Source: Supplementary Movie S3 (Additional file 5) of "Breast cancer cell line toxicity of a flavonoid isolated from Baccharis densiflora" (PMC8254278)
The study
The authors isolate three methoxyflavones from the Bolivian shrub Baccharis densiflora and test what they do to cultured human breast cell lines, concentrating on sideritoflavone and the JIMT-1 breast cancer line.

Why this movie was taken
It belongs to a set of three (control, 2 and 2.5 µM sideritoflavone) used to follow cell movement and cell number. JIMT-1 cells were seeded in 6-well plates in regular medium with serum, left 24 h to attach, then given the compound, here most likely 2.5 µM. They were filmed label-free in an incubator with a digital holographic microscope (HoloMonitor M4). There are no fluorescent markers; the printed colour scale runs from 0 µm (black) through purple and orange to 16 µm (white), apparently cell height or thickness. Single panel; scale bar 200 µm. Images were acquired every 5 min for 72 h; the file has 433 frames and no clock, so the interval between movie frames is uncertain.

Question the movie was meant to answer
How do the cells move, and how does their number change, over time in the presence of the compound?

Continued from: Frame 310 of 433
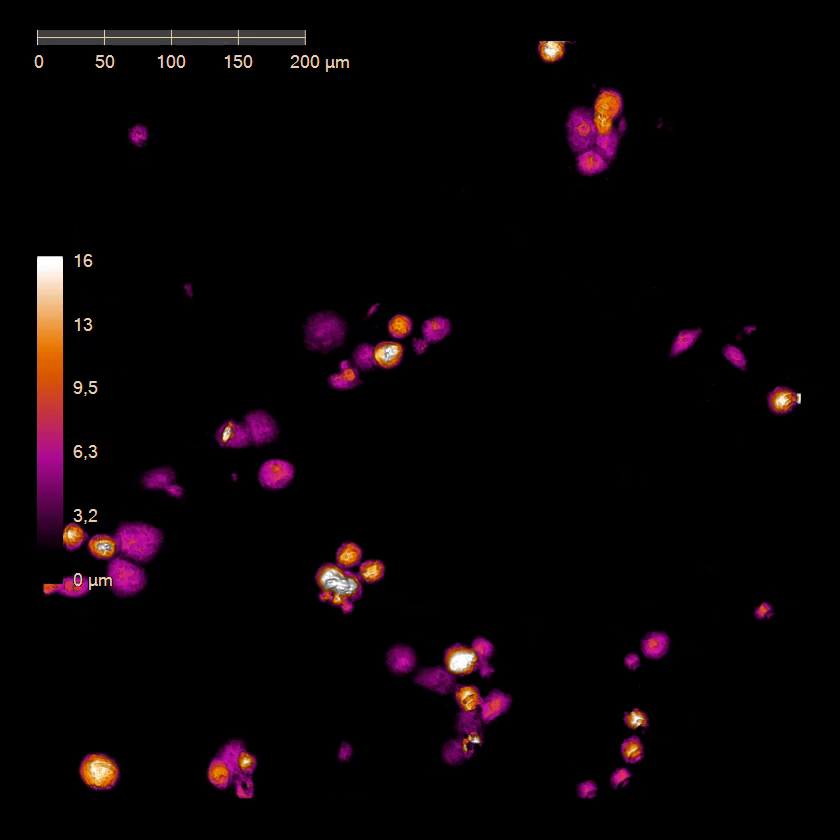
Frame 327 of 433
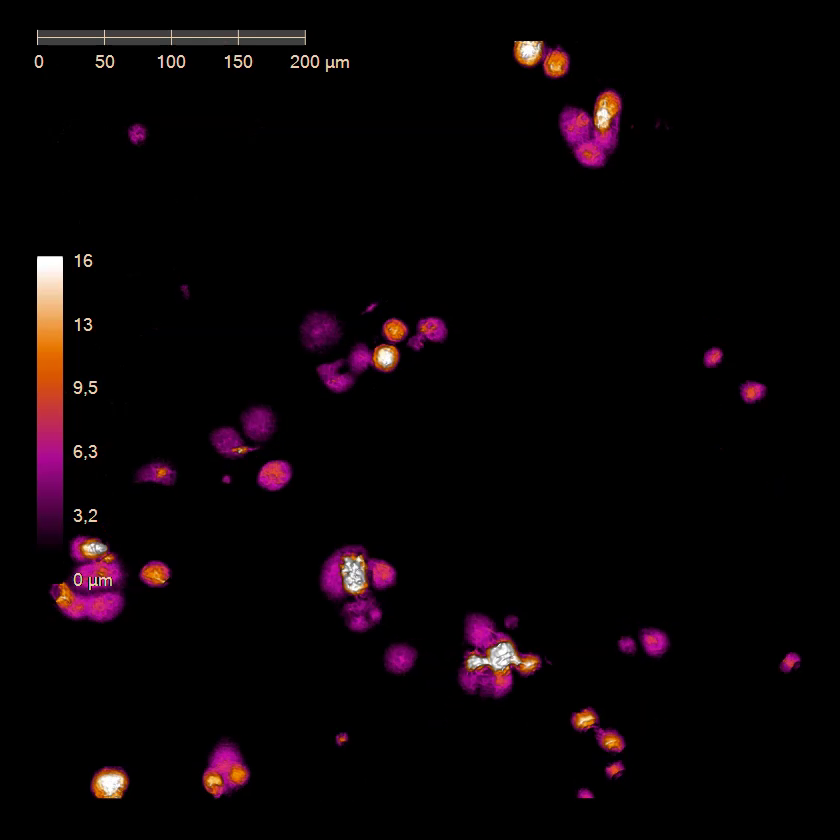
The large cell of the lower-central island survives its violent exit from the rounded state, at least in part. Within about ten frames its ragged mass relaxes into a broad, thin cell, with thinner patches at the right and below. This weakens apoptosis and favours mitotic slippage or irregular division, although no clean daughter pair confirms either. Two dense bodies, probably the long-rounded balls, climb over or press against it without splitting, for a while joined by a thin strand; overlap exaggerates their apparent height.

In the lower chain, the densest cell stays intact and undivided while the chain contracts around it. Within a frame or two it is drawn in from the end to the middle of what becomes a compact island, with two smaller dense bodies beside it and thin cells around the margin. Contraction along cell–cell contacts would do this.

At the left edge, broad cells draw into a coherent patch while rounded cells shuffle around them, and one ends up apart.

The two spindle-shaped daughters at the right meet, separate and become compact again, so their re-adhesion was temporary. The lone lower-left cell remains rounded and undivided.

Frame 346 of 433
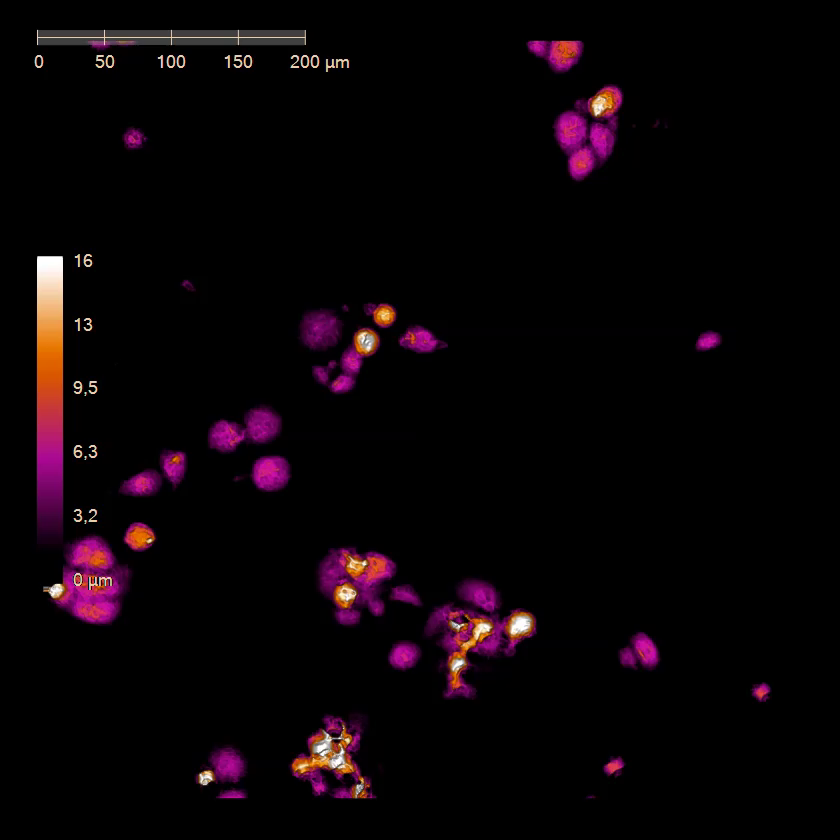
Loosely attached JIMT-1 cells are regrouping, and much of the change now comes from joining, leaving and entering the field rather than clean division. Below the lower-chain island, two dense cells become ragged and shift. A thin body with a dense core, probably derived from them, reaches the island and forms a stretched tail. Failed mitosis or apoptotic blebbing could explain the raggedness; its attachment does not prove survival. Inside the island, the largest dense cell moves to the edge and then apart, still undivided.

Adhesion recovers at the left, where the rounded cell atop the patch flattens into it. In the lower-central island, the stacked dense bodies separate: one stays round while the other turns angular and less dense, perhaps respreading. A thin cell also leaves this island.

A dense, irregular aggregate enters from below, while the long-rounded lower-left cell exits, its fate unknown. Field counts therefore mix proliferation with exchange. Even so, the untreated field, open to the same exchange, already holds more than twice as many bodies, so growth is probably curbed here.

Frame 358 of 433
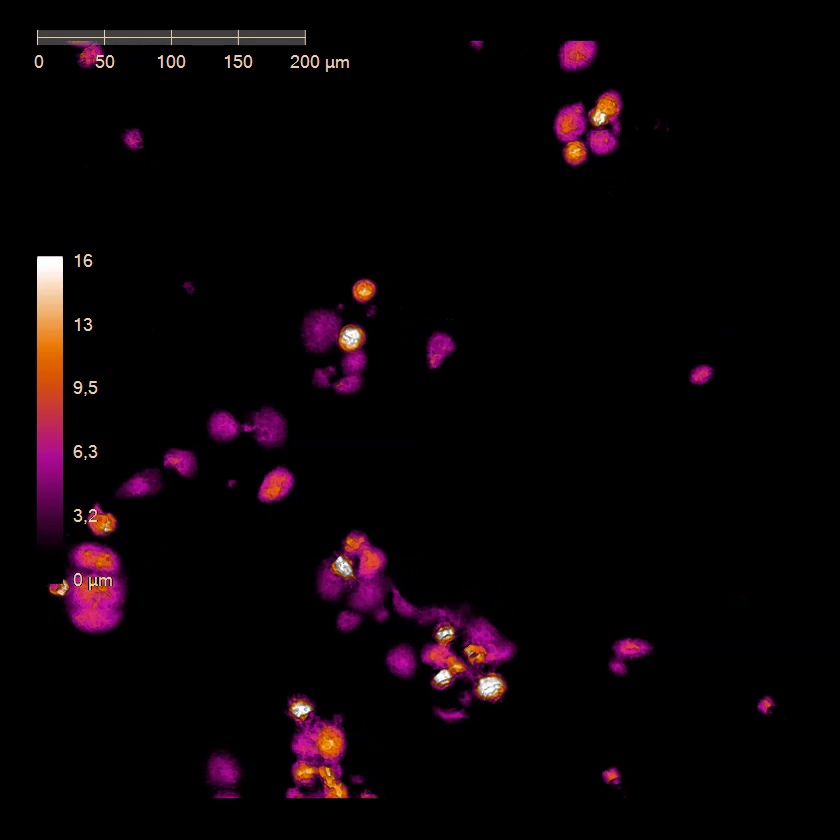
JIMT-1 cells still hold together in islands, yet the densest ones remain undivided. In the lower-chain island, the stretched, dense cell material draws back in after its tail end separates as a small thin body. It then spans two dense bodies as a narrow strand, which shortens and breaks up by the end. A contracting cell remnant or a failed cytokinetic bridge could explain this; no clean daughters confirm division. The large round cell beside it moves around the margin, still round.

A thin cell between the two lower islands stretches until it nearly joins them, so some cells still spread and make contacts. In the lower-central island, a dense ball shifts about 20 µm over its neighbours while a broad, thin area widens beneath; its upper companion becomes less dense, supporting partial respreading.

At the upper right, one cell rounds up, perhaps for mitosis. The aggregate below loosens into a smoother, flatter cell and a separate dense ball, so it included at least one probably intact cell.

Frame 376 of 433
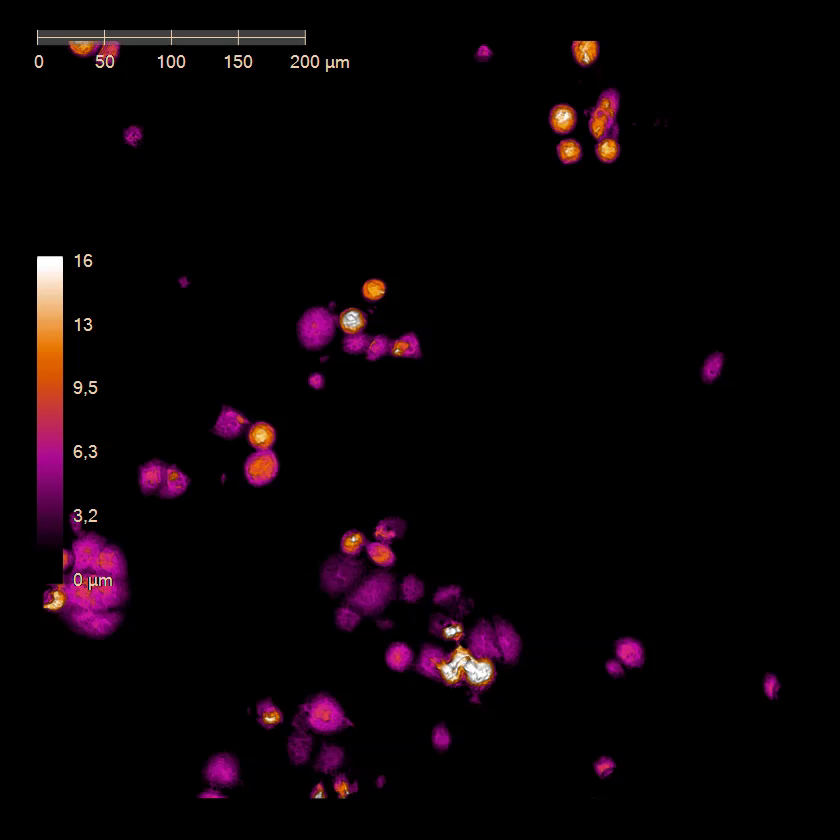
The JIMT-1 cells round up again, now across several groups. In the upper-right island, two flatter cells turn dense and round beside one already rounded, and a cell above follows. Near-synchronous mitotic entry or shared weakening of adhesion would fit; no new daughters are visible there. Left of centre, an oval cell and one of the two thin cells above it round up within about two frames of each other and come together, while the other thin cell stays flat with a narrow process reaching toward them. Each can be followed, so neither has divided. The oval cell partly respreads, then becomes denser and rounder again beside its partner, so its rounding is reversible and fits fluctuating adhesion better than one normal mitosis.

In the lower-chain island, the dense bodies draw into a ring-like mass, then a lobed clump, without clean cytokinesis. Their saturated heights are unreliable, so clumping of arrested or dying cells is only probable.

Other cells keep adhering. The large cell in the aggregate below flattens, supporting its survival, and the left patch takes in or loses the dense body above it while staying coherent. In the lower-central island, a dense ball elongates, then shortens undivided, while broad, thin cells beneath stay spread along a shared border.

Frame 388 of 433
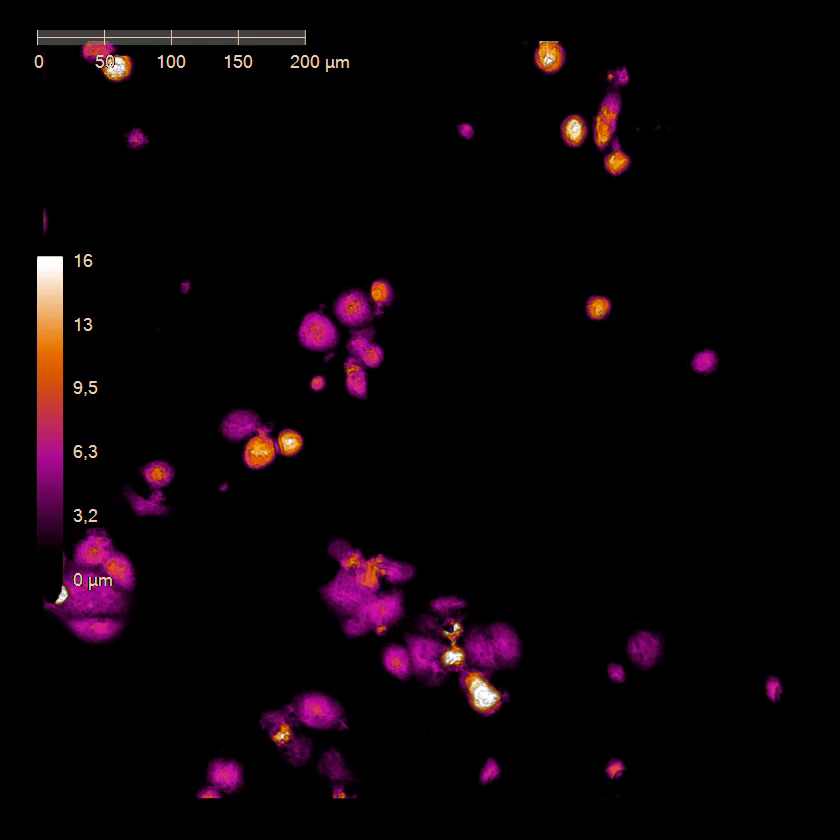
The JIMT-1 cells continue to leave the rounded state without clean divisions. In the central group, the very dense cell thins and broadens into a single flat cell, with no sister seen. Slippage out of mitosis without cytokinesis would fit, but so would simple re-adhesion. In the lower-central island, the long-rounded ball gives up its smooth outline, becoming a thin lobe with a dense core, and its neighbour also turns irregular. The broad cells beneath draw closer together. Respreading over them or irregular division are both possible.

The lower-chain clump draws out into a row: two small dense bodies, the upper one turning ragged, and a larger lobed body that smooths into an oval by the end. The clump was therefore several cells or pieces, some of which may be dying.

One round cell leaves the upper-right island, moving about 120 µm, fastest at first, and stays undivided, as do the rounded cells left behind. This favours weakened adhesion for that cell. The dense pair left of centre pivots, one cell elongating only briefly.

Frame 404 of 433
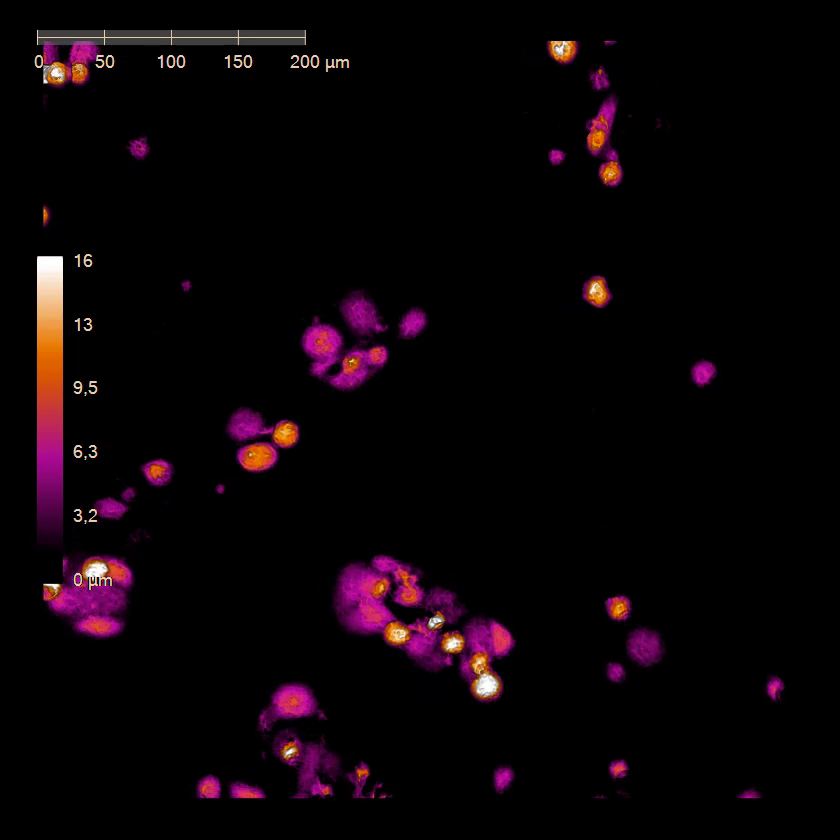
The JIMT-1 cells keep exchanging between spread and rounded states, and the two lower islands now meet. The broad cells of the lower-central island draw into a smooth patch that touches the lower chain, probably through new cell–cell contacts, while the irregular dense material on top persists without clean daughters. In the lower chain, a thin edge cell stays flat for most of the interval, then rounds up within a few frames. One cell in the left patch does so earlier and stays dense. Both fit mitotic entry or retraction; neither divides. The lobed oval in the chain resolves into one large and one small dense ball, from unequal cytokinesis or separation of two stacked cells.

In the central group, a denser cell flattens and moves apart while thin bodies merge into a crescent, so adhesion still recovers.

Two round cells from the upper right travel in succession, about 225 and 120 µm, roughly the same way as a small fragment, while spread cells stay put. That restores drift as the likelier explanation over bleb-driven migration.

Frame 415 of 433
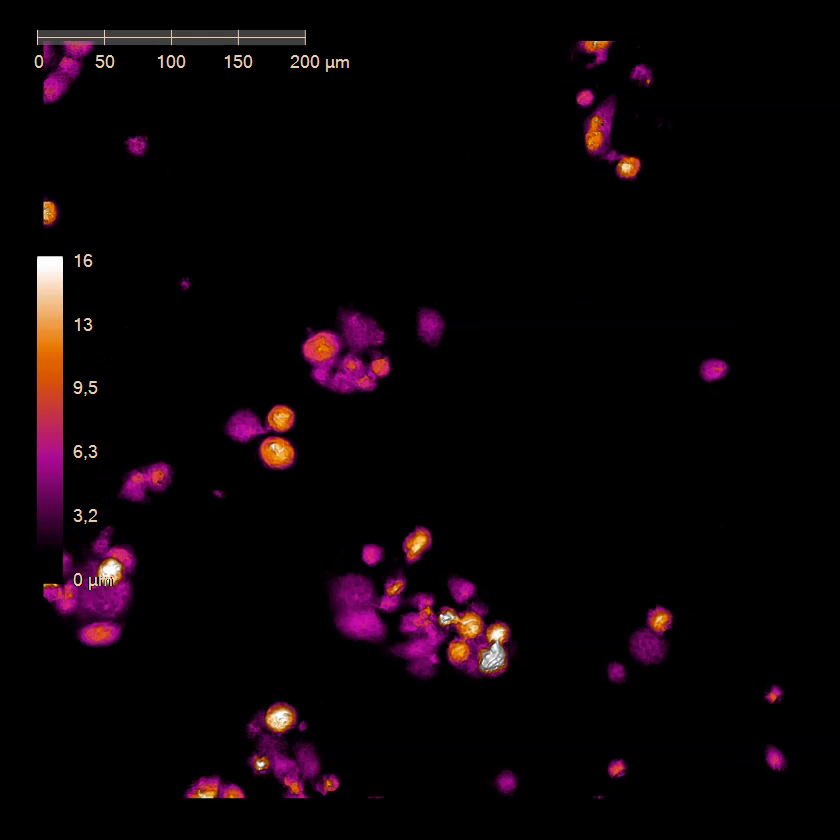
The contact between the two lower JIMT-1 islands does not hold: the broad cells remain as a thin patch at the left while a gap opens beside them. The irregular material on top breaks into small, separate bodies, suggesting failing adhesion, fragmentation or both. Two dense bodies near the old junction stretch into a lobed strand, then partly separate but stay linked by a neck. Cytokinesis is possible, but they began as separate bodies, so clumping is likelier. The chain's flat edge cell rounds up against the very dense ball.

Below, the large cell that had flattened rounds up late in the interval, perhaps entering mitosis; it has not divided.

The lone dense cell from the upper right travels about 230 µm to the island's upper edge, slowly at first, elongating and turning on the way. Nearby loose cells do not follow, and one enters briefly and withdraws. My return to drift as the likelier explanation is therefore less secure: active amoeboid migration fits too, though local flow remains possible.

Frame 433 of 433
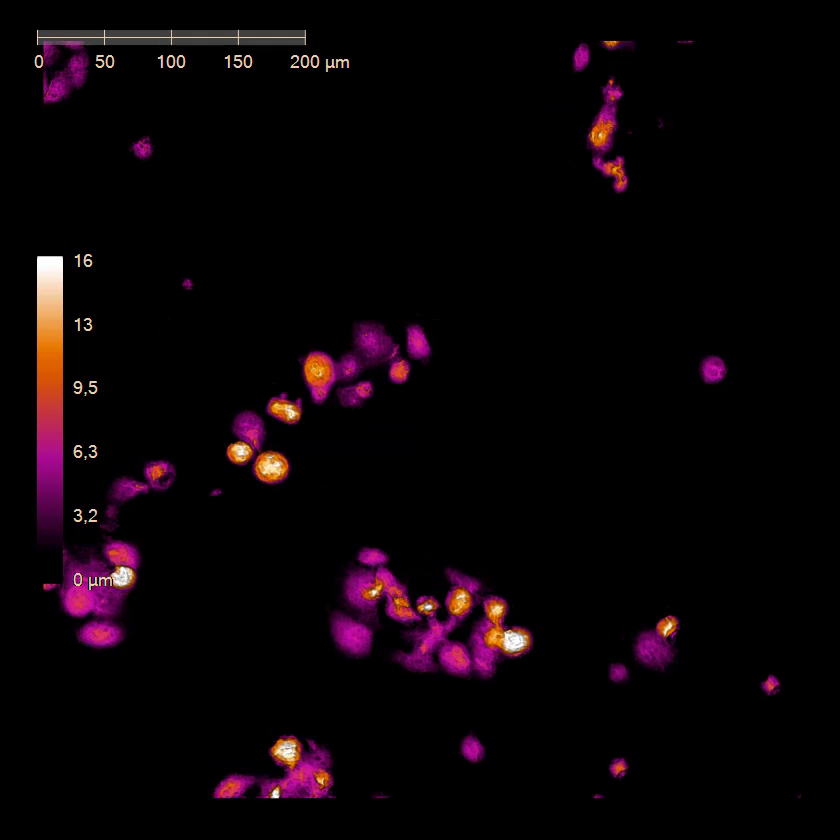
The JIMT-1 cells finish the movie still exchanging between spread and rounded states, without a clean division here. The lone dense cell leaves the lower island, pauses, turns and stops between the dense pair and the central group, about 140 µm away. Its lobed, elongated outline and turns suit amoeboid migration. Its fastest step, however, covers about 80 µm in a single frame while nearby cells hardly move, which suits a detached cell carried by local flow, so neither can be preferred.

At the upper right, a round cell breaks into small pieces, becomes compact, then ends as a ragged, lobed chain. Apoptotic blebbing is likely, although irregular division cannot be excluded.

In the lower island, the necked bodies separate unequally, keeping clumping likelier than cytokinesis. A rounded neighbour flattens and the broad patch rejoins, so adhesion still recovers. The dense pair and the rounded cell below remain undivided.

The field ends with about twice the bodies it started with, and fragments and migrants inflate even that, whereas the untreated field ends with nearly five times its starting number. Together with frequent undivided rounding, this suggests that sideritoflavone disturbs cell division or adhesion, though each condition is a single field and the dose is inferred.

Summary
JIMT-1 cells grow by alternating spread and rounded states: integrin adhesion flattens them, while spindle assembly and cortical tension round them for division. If the 433 frames span all 72 h, each is 10 min, and the times below assume this. Just under 30 weakly spread cells start the movie. They divide, sometimes irregularly, by 9–18 h (frames 55–109), and from about 27 h (frame 160) daughters and arriving cells form islands whose members join, leave and re-adhere. A left-hand cell that stays round for most of the first 34 h breaks up at frame 205, yet at least one part flattens soon after. Large cells round up near 50 h (frame 302). One becomes ragged at once (frame 303) and relaxes into a broad cell by 54 h (frames 310–327). Undivided rounding dominates from about 60 h to the end, with a probable apoptotic breakup late. Mitotic delay and slippage would explain much of this, but without chromosome markers weak adhesion remains possible.

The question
Number: an automated count of bodies roughly doubles here, from about 25 to 50, and is nearly flat between about 30 and 60 h (frames 181–361). In the movie taken as the untreated control it rises from 28 to about 133, and in the one taken as 2 µM from 30 to 95. Growth is therefore clearly curbed, more at the higher presumed dose. Fragments, overlap and traffic across the field edge make these body counts, and each condition is one field with an inferred label.

Rounding: about a quarter to a half of cells stand taller than 10 µm here, against about 2–12% in the control. Two control mitoses that could be followed rounded for only five or six frames before two daughters appeared.

Movement: ordinary cells are not clearly slower. Median steps are about 2–4 µm per frame here and 2.4–3.3 µm in the control. Some rounded cells travel 100–230 µm, notably in frames 389–433, by drift, amoeboid migration or both.

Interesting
1. Some cells leave long rounding without a clean daughter pair, yet flatten again (frames 302–327, 376–388). Tracked rounded episodes of at least 6 h number about 16 here and 4 in the far more crowded control. This could be mitotic slippage, which in cells arrested by microtubule poisons leaves tetraploid survivors (PMC6274067). A different flavone, flavone acetic acid, blocks mammary carcinoma cells in mitosis (PMC2363136). I am moderately confident of the behaviour, less of the cause. Filming with labelled histone H2B and a cyclin B1 reporter, then staining spindles, would test it.

2. Some late rounded cells are about 26–30 µm across (frame 302), against roughly 20 µm at the start. Because both are rounded, spreading alone does not explain this. Growth without division, and perhaps polyploidy, could, and fusion is possible. An occasional untreated cell also rounds to about 25 µm or more, so size alone is not proof of a drug effect. DNA-content cytometry and tracked dry mass in all three conditions would test it.

3. One dense, rounded cell reaches the lower island, turns and leaves while nearby cells hardly move (frames 404–433). This could be amoeboid migration, but one step of about 80 µm in a single frame fits passive transport as well; confidence is low. Faster imaging with an actin reporter and inert beads to reveal flow, plus ROCK or myosin inhibition, would test it.

